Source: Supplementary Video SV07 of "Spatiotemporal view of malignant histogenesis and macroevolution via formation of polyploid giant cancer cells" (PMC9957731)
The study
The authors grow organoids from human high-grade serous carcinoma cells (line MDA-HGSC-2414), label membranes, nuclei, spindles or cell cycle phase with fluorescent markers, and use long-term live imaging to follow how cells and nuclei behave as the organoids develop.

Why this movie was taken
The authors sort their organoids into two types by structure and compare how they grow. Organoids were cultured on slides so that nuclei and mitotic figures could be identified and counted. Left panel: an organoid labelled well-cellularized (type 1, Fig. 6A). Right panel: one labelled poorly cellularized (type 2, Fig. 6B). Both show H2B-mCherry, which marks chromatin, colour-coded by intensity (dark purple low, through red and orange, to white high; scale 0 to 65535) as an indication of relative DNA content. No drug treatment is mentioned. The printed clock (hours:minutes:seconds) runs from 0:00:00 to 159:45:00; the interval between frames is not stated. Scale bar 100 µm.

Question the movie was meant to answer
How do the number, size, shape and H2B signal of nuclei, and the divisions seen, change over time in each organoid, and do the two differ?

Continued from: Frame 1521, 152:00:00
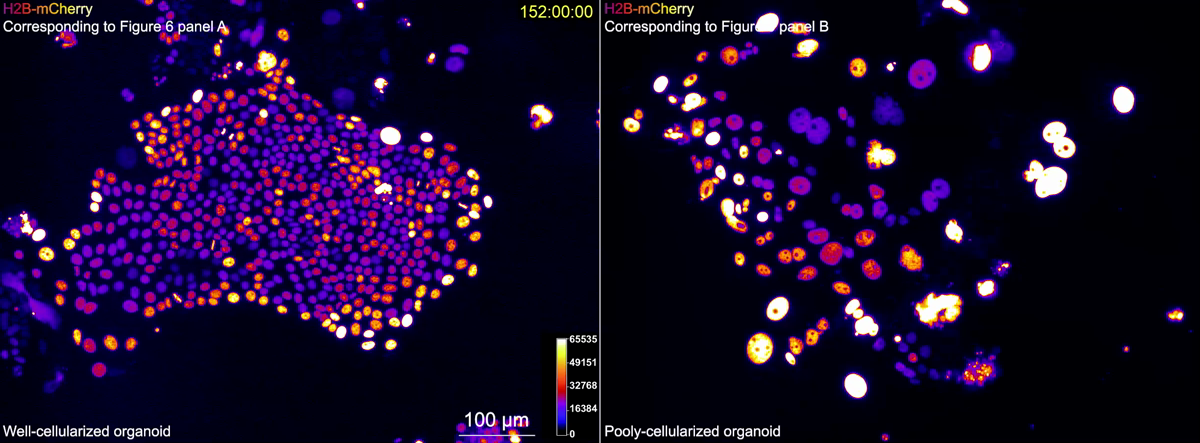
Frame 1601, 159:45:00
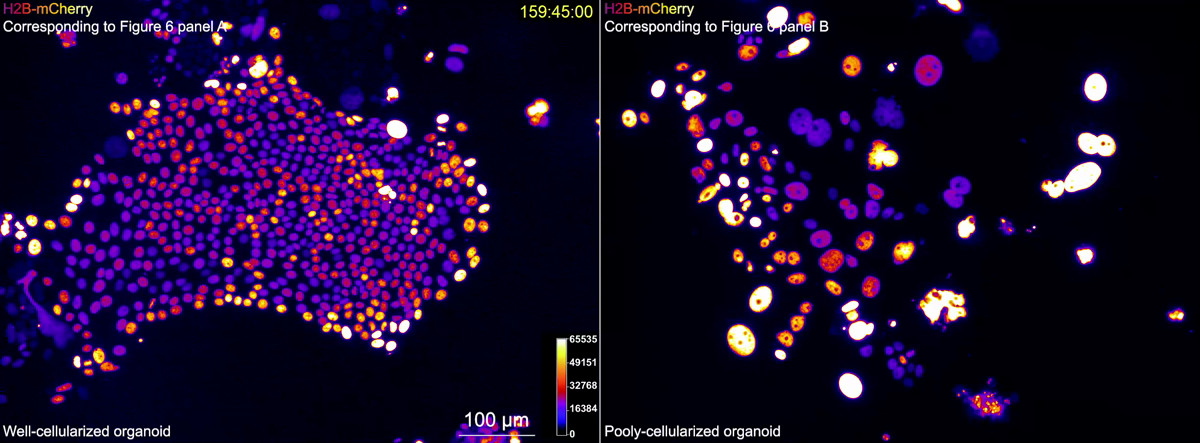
The movie ends with the two organoids far apart: the compact one has grown roughly tenfold since its first day, to about 600 resolvable nuclei that are nearly all small, including neighbours it has met, whereas the poorly cellularized one still mixes about a hundred small nuclei and giants. Several short bars appear together inside the compact organoid near its left side at 156 hours and are mostly gone by 157.25, consistent with quick, local mitoses. It is not free of enlarged cells: one saturated rim nucleus reaches about 460 µm², some five times the typical size there.

In the poorly cellularized organoid, the broad, irregular chromosome mass stays condensed without sisters, now for about 15 hours, so prolonged arrest or death in mitosis both fit. Brief bars among the small dim nuclei at the lower end suggest that those cells still divide. The outer nuclei keep their nucleoli as they stretch and rotate, probably moved by their cytoskeleton.

An angular, saturated body shifts outward within about an hour and then stays put, while nearby chromatin fragments scatter, as expected of dead, detached cells. The contracted upper giant drifts out of view by 154.75 hours without having divided, which again favours death.

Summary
These carcinoma cells turn chromosome duplication into cell number only when mitosis separates two daughters; when it fails, a cell can survive with enlarged or multiple nuclei. The compact organoid started as dozens of small nuclei and became a broad sheet of about 600 by 159.75 hours. Complete divisions are visible from the first day, for example a rim nucleus splitting by 14.75 hours, and extension of its edges and contact with neighbours show that movement contributed.

The poorly cellularized organoid already contained giants at 0 hours, so their origin was not seen. It loosened while some nuclei divided fully (for example at 18.25, 32.25, 50.25 and 111 hours). From the first day, others condensed and returned as one nucleus, after about 2 to 17 hours, favouring slippage or failed segregation. Three-armed plates at 78.25 and 132.25 hours suggest tripolar spindles. One arrested nucleus broke up after roughly 23 hours, by 130.75 hours, probably dying; another shrivelled some 40 hours after its failed mitosis. The lobed cluster moved and rearranged, and the upper giant doubled in area after 40 hours before collapsing at about 137 hours.

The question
The movie answers partly. The two organoids clearly differ: the compact one gains hundreds of nuclei that stay mostly small and oval, with brief mitoses throughout (14:45:00 to 156:00:00), whereas the other goes only from about 75 resolvable nuclei at 20 hours to about a hundred and keeps small, giant and lobed nuclei together. Its large nuclei often enter mitosis without visibly dividing (42:00:00 to 159:45:00), though smaller ones divide. The contrast is not absolute: one compact-organoid rim nucleus grew to about five times the typical area.

H2B signal does not settle DNA content: it saturates, rises with compaction and varies with focus and probably expression. Without membrane or spindle markers, failed cytokinesis and multinucleation remain inferences. Only one organoid of each type is shown, so generality is untested.

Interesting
First, nuclei at the compact organoid's rim are brighter than interior ones by about 20 hours and remain so: both start near 0.45 to 0.5 of full scale, then average about 0.6 at the rim and 0.4 inside. Edge cells may express more reporter, sit better in focus or differ in DNA content. The pattern is clear, its cause uncertain; DNA FISH or calibrated DNA staining with three-dimensional imaging would test it.

Second, the petal-like nucleus left by a failed division at 108 hours formed a three-armed plate, split into three groups at 133 hours, and came back together within about half an hour as one nucleus. Extra centrosomes inherited from failure could perpetuate failure; reconverging daughter nuclei and multipolar mitoses are known in other cultures of this cancer (PMC7018727). I am confident of the repeated event, not of its cause; live centrosome and membrane markers would show it.

Third, three touching nuclei condensed together into one chromosome mass between 143.75 and 144.5 hours, and a joined pair did the same at 63 hours, suggesting that shared cytoplasm synchronises mitotic entry. Confidence is fairly high for synchrony, moderate for shared cytoplasm, because no membrane is visible. A membrane marker with a cell-cycle reporter would test it.

